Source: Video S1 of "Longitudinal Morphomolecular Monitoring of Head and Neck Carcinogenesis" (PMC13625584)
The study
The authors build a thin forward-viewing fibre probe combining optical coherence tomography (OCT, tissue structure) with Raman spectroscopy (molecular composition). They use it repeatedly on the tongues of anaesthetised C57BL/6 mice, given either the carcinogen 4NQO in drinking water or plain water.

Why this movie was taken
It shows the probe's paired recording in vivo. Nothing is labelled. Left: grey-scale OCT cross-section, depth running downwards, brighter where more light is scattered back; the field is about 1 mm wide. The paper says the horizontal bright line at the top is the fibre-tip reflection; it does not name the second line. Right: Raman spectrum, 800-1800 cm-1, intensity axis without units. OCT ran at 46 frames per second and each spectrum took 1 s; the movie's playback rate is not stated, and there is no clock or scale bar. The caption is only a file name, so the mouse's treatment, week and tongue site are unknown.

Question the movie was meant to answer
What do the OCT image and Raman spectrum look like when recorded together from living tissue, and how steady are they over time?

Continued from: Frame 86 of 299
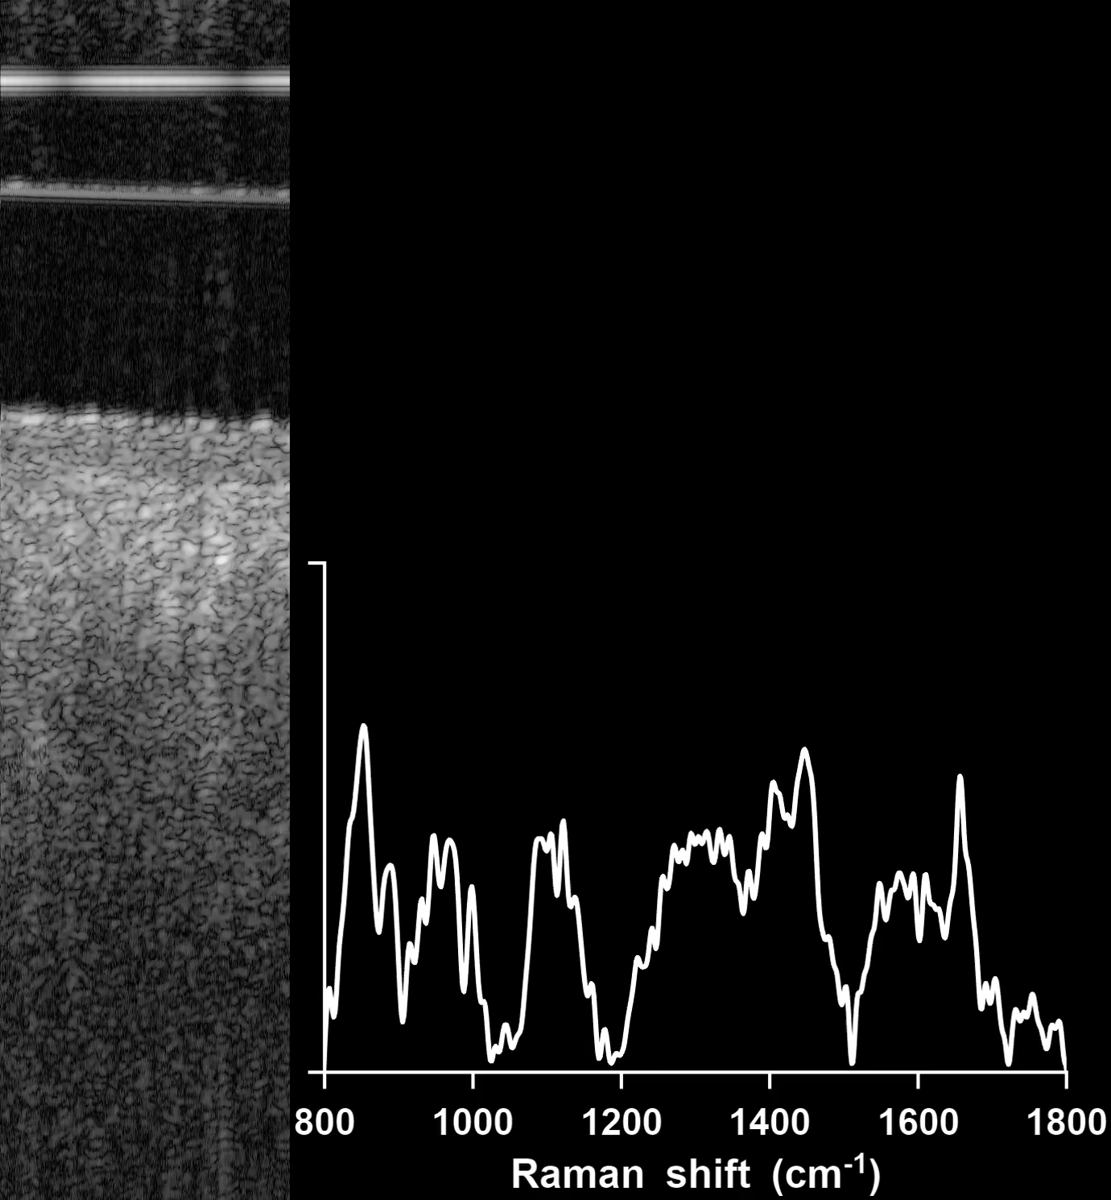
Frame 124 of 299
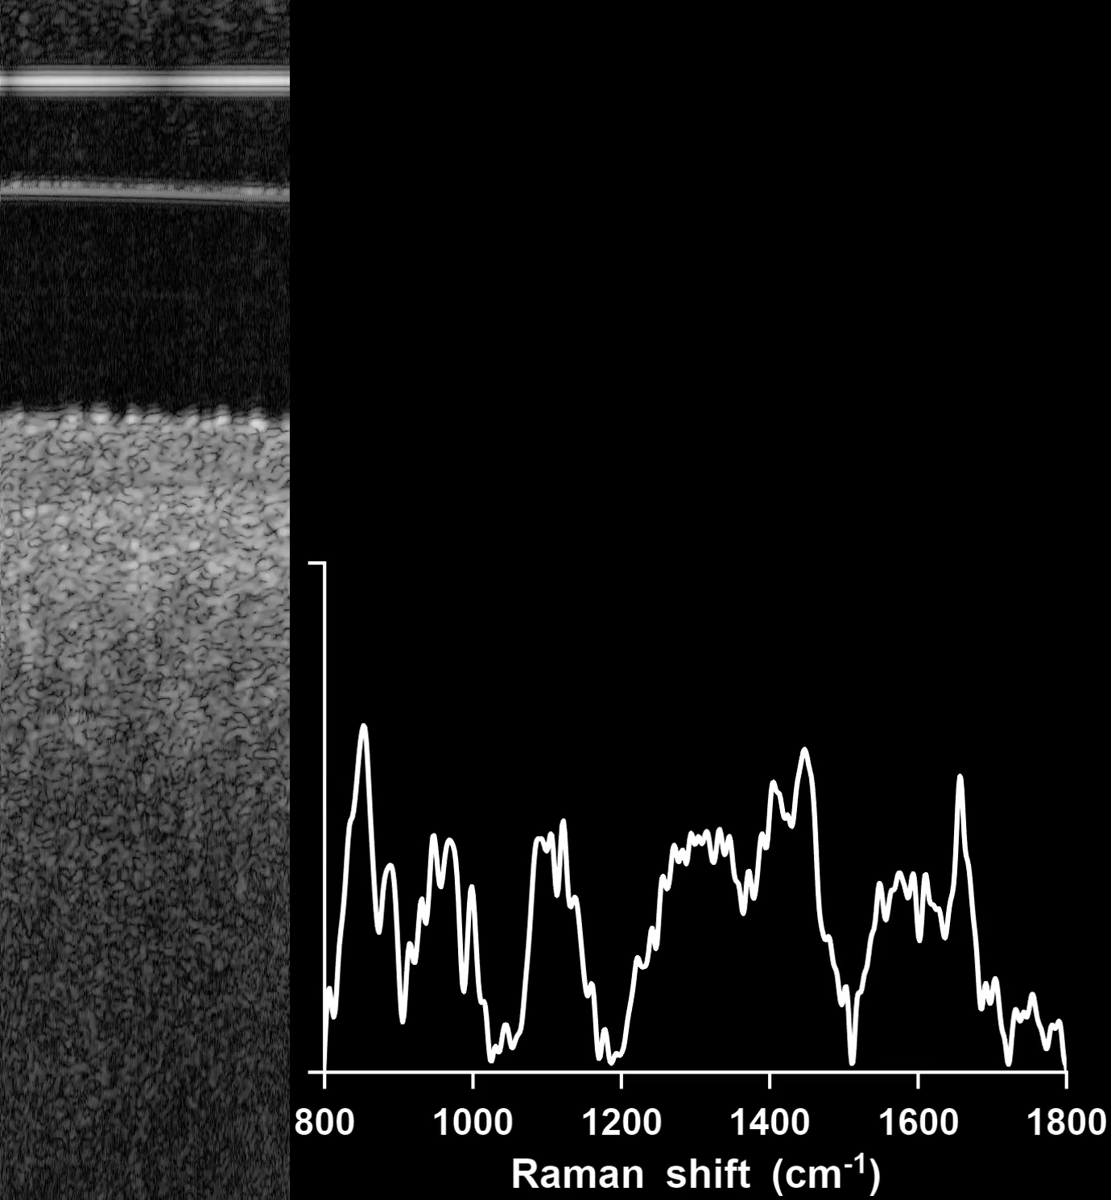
The deep tongue settles into one position and is then jolted again, so its motion comes in bursts rather than as constant slip. From early in the interval a bright scatterer at mid-depth slides about 0.1 mm and comes to rest, and the coarse pattern around it persists for roughly 20 frames although the fine speckle keeps changing. It could be a muscle fascicle, a connective-tissue septum or a small nerve. Two frames ago the streaking began, and one frame ago it filled the whole width, starting directly below the bright upper tissue; the scatterer vanished. The streaking is now partly eased.

The sharp upper limit of the streaks suggests a mechanical boundary, perhaps lamina propria over muscle, with breathing or a twitch moving the muscle. No steady rhythm is established.

A dimmer band lies under the thin bright surface line in nearly every frame so far. Its constancy through changing speckle strengthens the reading of epithelium over more strongly scattering lamina propria, as in human oral mucosa (PMC3414779). The surface beads thin, return and rearrange, which fits uneven keratin or saliva at the contact surface.

The third Raman reading is still held, adding no chemistry.

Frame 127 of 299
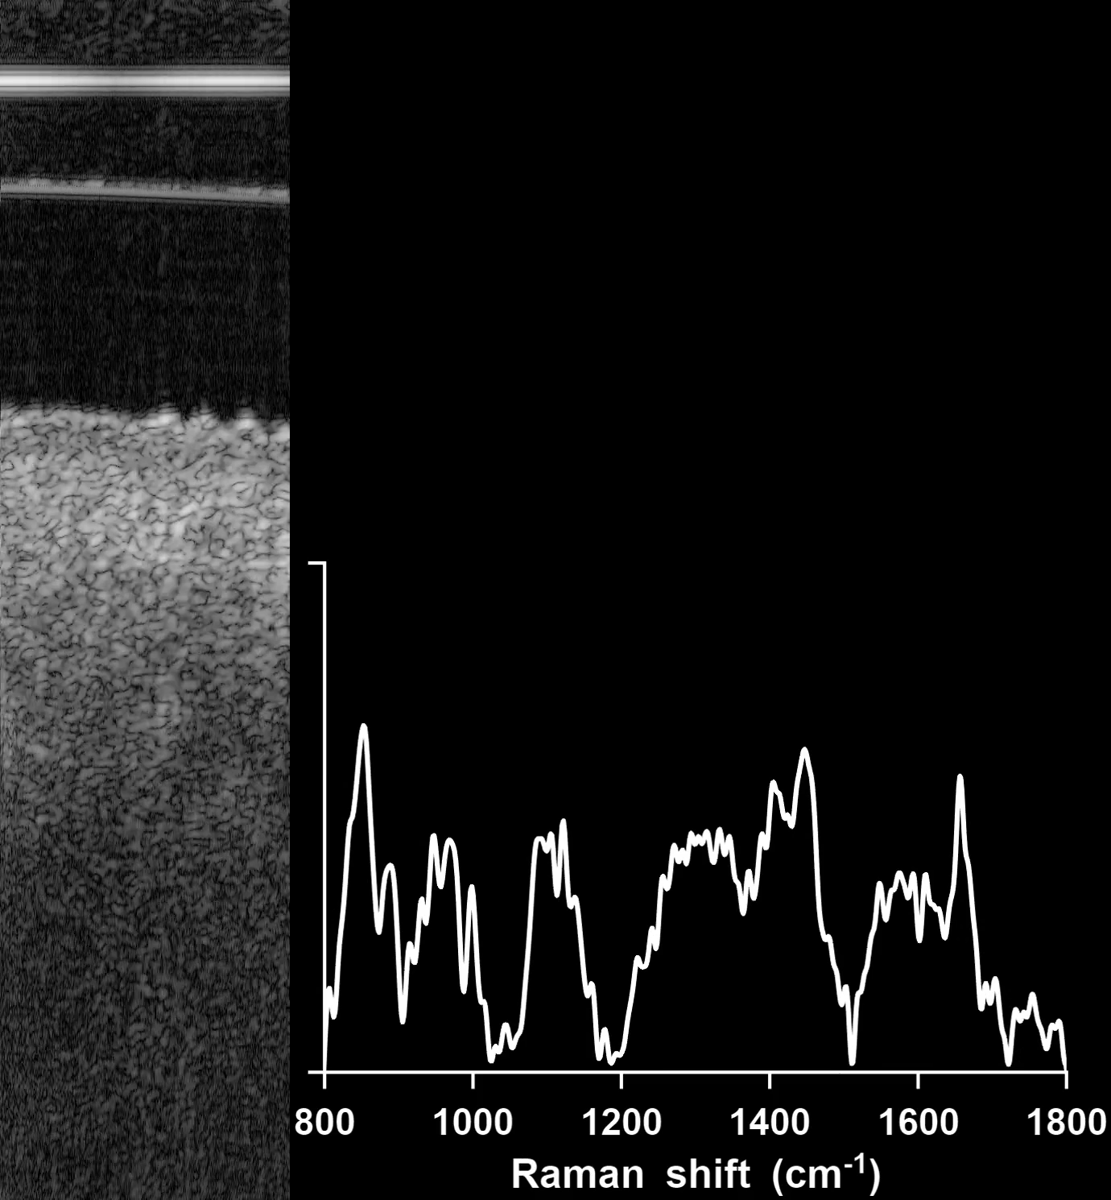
The deep tongue is recovering from its jolt, and the upper mucosa shows a clearer lower limit. Its strongly scattering layer ends more abruptly above dimmer tissue from the middle of the interval, and this lasts to the current frame although the speckle changes each time. The layer reaches deeper on one side midway, then evens out. Collagen-rich lamina propria giving way to striated muscle is a reasonable guess, since dense, irregular collagen often backscatters more, but attenuation and focus could also create such a step.

A bright scatterer now reappears at mid-depth close to where one was lost when the jolt began. If it is the same structure, the tissue was pushed aside and is springing back, which favours a brief jerk over lasting slip. The dimmer band under the surface persists, as expected of epithelium.

The surface tilts a little more, and its beads thin, almost vanish and return on one side only, which suits small slips across uneven keratin or saliva. The deep streaking eases one frame before the end, then partly returns near one edge; neither a whole breathing cycle nor a pulse is shown. The Raman reading is still held.

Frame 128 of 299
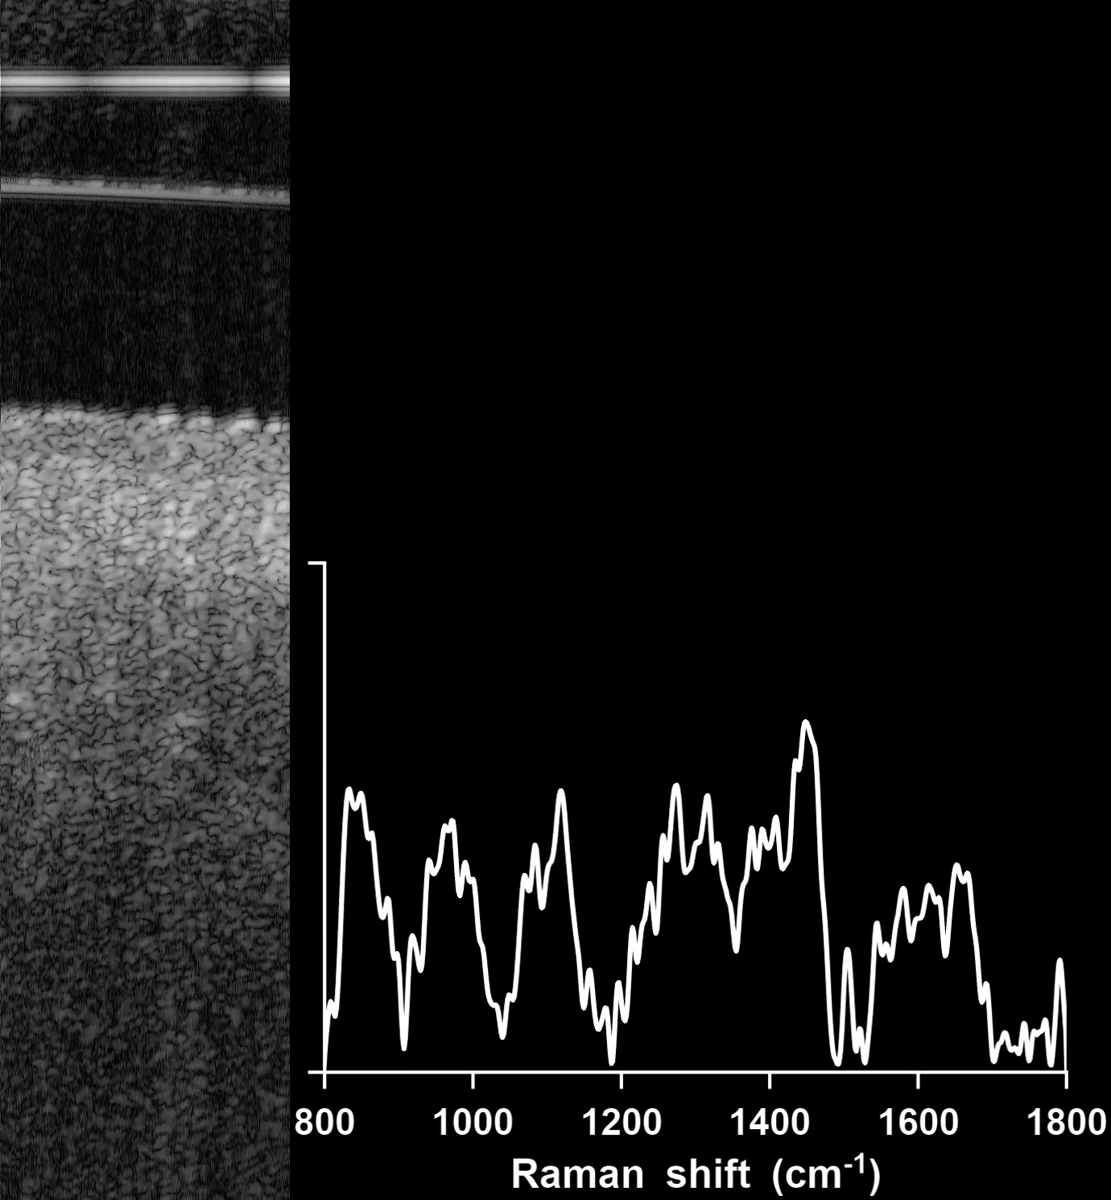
The mucosa has now been read chemically a fourth time, 42 frames after the third reading. Proteins and lipids keep their CH₂/CH₃ band near 1448 cm⁻¹, now the tallest in the spectrum and the most reproducible sign of tissue in all four readings. The sharp peak near 1657 has sunk into a low, broad amide I/C=C region, and the narrow peak near 1000 is reduced to a weak shoulder, so that possible phenylalanine line has not recurred. Peaks now stand near 1273 and 1315, not quite where the second reading had them, so separate lipid and amide III assignments remain unsafe.

A new spike near 1790, where soft tissue has few strong bands, is about as large as many of these differences. Noise therefore probably explains most of them, rather than changing composition.

The tissue agrees: its surface height, tilt and one-sided beading hold, and its strongly scattering upper layer still gives way to dimmer tissue at a similar depth, while the speckle beneath changes.

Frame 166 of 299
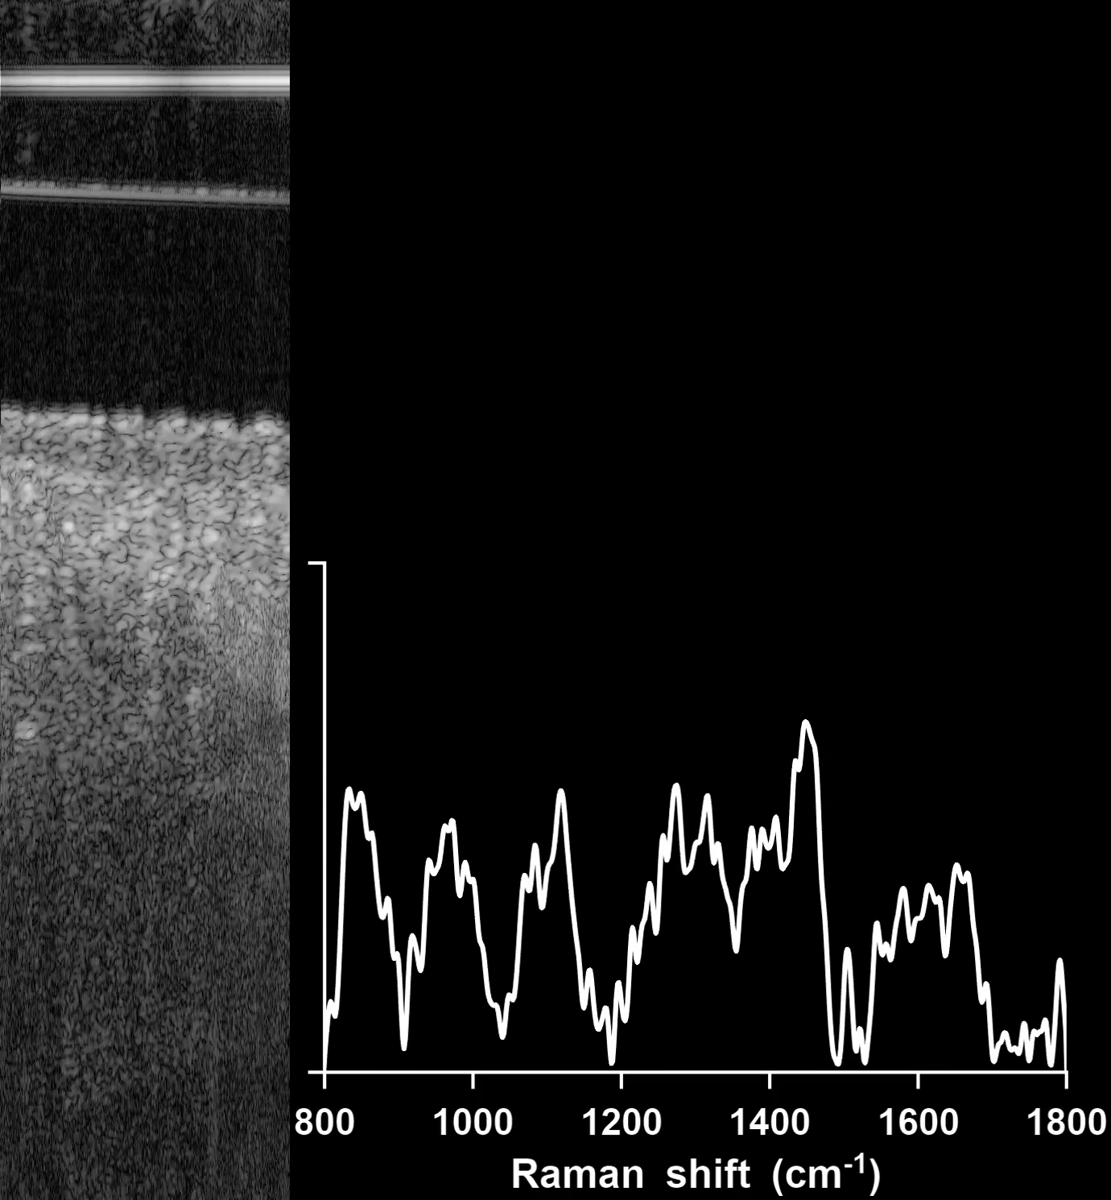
The deep tongue is jolted again after a long quiet stretch in which it had returned to its earlier position. Soon after the last jolt the mid-depth scatterer slid back by about 0.05 mm to its former place, and the coarse tissue pattern then matched the one seen before the jolt far better than the pattern during it. The tissue is therefore displaced and recoils elastically; it has not simply slipped to a new site. In the current frame the scatterer is lost and the deep tissue is finely streaked, with a brighter streaked zone at one edge just under the strongly scattering layer. The tissue above keeps coarse speckle and the surface its height.

Such bursts have now come near frames 1–5, 24–26, 82–85, 122–127 and 166. The spacing is uneven, about 22, 58, 40 and 43 frames. Isoflurane-anaesthetised mice breathe about 75–97 times a minute (PMC4858227), or every 28–37 frames at the stated rate, so a plain breathing rhythm fits poorly, though the anaesthetic here is unknown. Gasps, swallowing or muscle twitches are other guesses. The last bursts fall near Raman updates, but the 24–26 burst did not and none preceded the update at frame 44, so an acquisition effect is less likely.

The fourth Raman reading is still held.

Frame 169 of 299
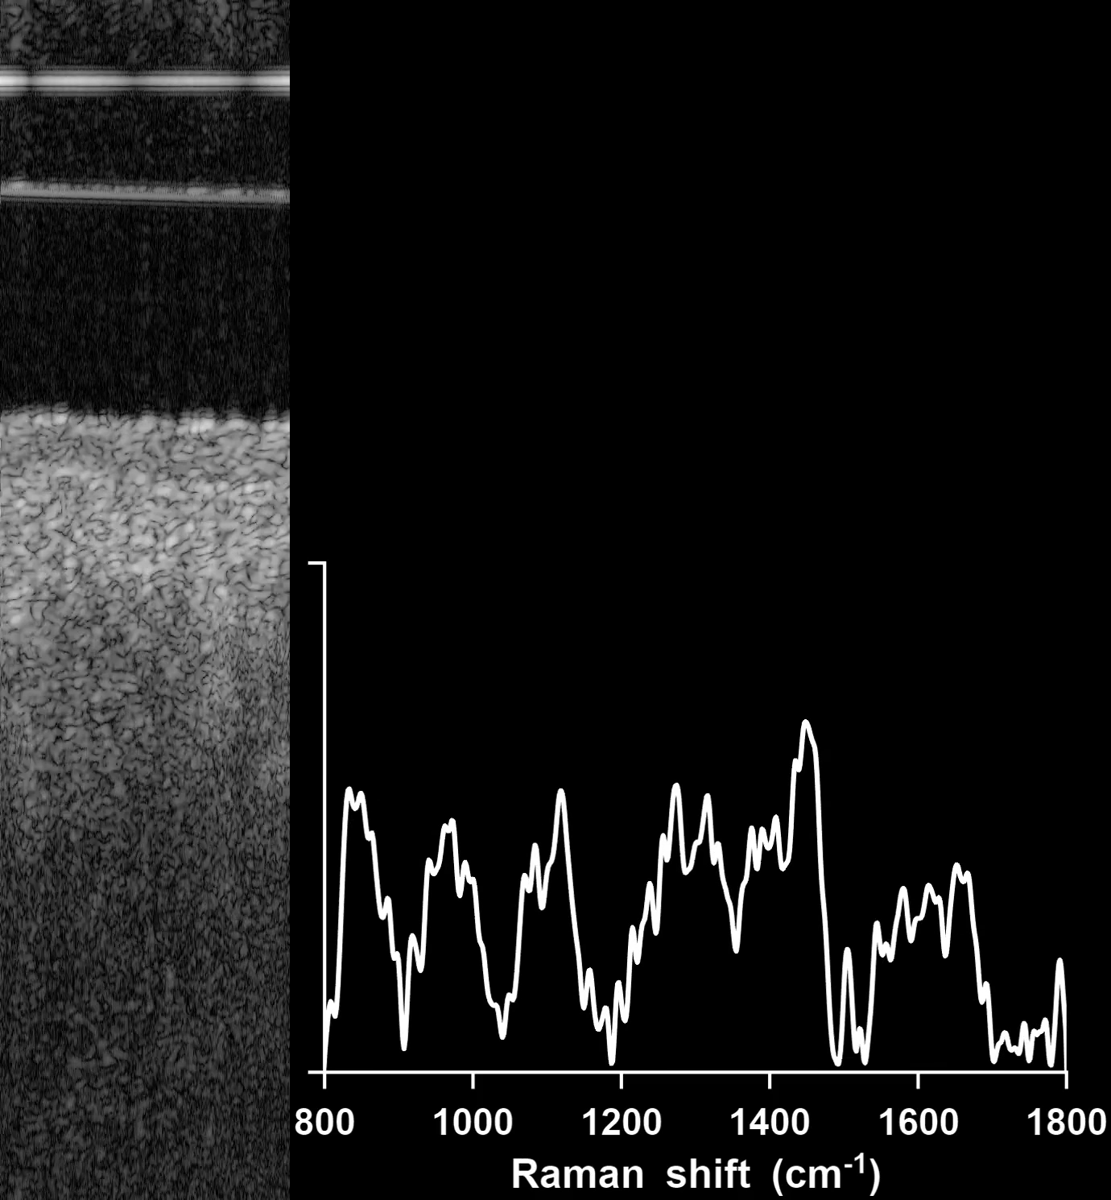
The jolt continues unevenly through the deep tongue, with one side moving more than the other. One frame after the last note most of the deep tissue regains coarse speckle, but a zone on one side stays finely streaked, with a slightly arched top just under the strongly scattering layer and streaks continuing below. It weakens in the next frame, then returns as deep streaking comes back across much of the width.

One-sided shear of muscle beneath mucosa held against the probe explains this simply, since the zone comes and goes with the wider disturbance and earlier bursts streaked the whole width. Red cells in a vessel near the base of the lamina propria could add to it, because flow scrambles the signal there and beneath it (PMC8785979). But no such zone persisted when the tissue was quiet, so flow is the weaker reading, and four frames show no pulse.

The mucosal surface keeps its height while its beads rearrange, and the speckle of the upper tissue changes almost completely between frames. The upper mucosa therefore moves too, only slowly enough to stay sharp within each frame. The fourth Raman reading is still held.

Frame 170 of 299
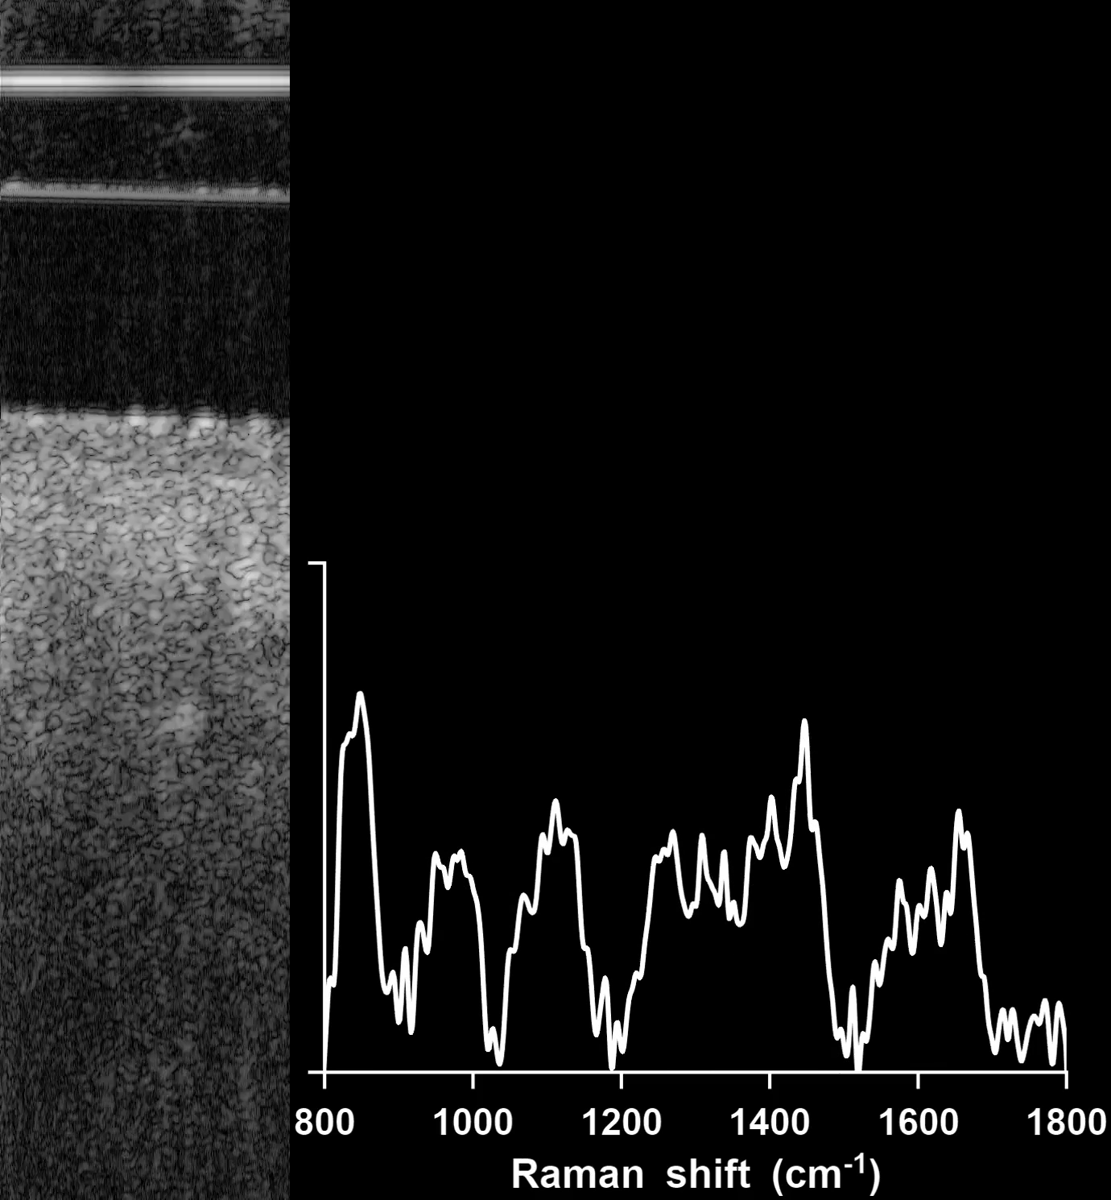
The mucosa has now been read chemically a fifth time, 42 frames after the fourth reading. Proteins and lipids keep their CH₂/CH₃ band near 1447 cm⁻¹ at almost the same height but narrower, and the amide I/C=C peak near 1655 sharpens again. Peaks near 1268, 1308 and 1338 roughly repeat the second reading, so lipid and amide III modes gain modest support, though ripples there are as large. Phenylalanine still shows no clear line, and the 1790 spike shrinks, as noise would. The tallest peak, near 848, could include tyrosine or collagen proline, but residual fibre background is at least as likely.

The mucosal surface holds its height while the deep tissue regains coarse speckle, ending the jolt. A bright scatterer reappears beneath the strongly scattering layer, about 0.1 mm to one side of where a similar one rested before the jolt. If it is the same structure, the deep tissue is still displaced and has yet to recoil. Streaking has eased at three Raman updates, but an earlier burst came mid-interval and the first update had none, so the match is probably partly chance.

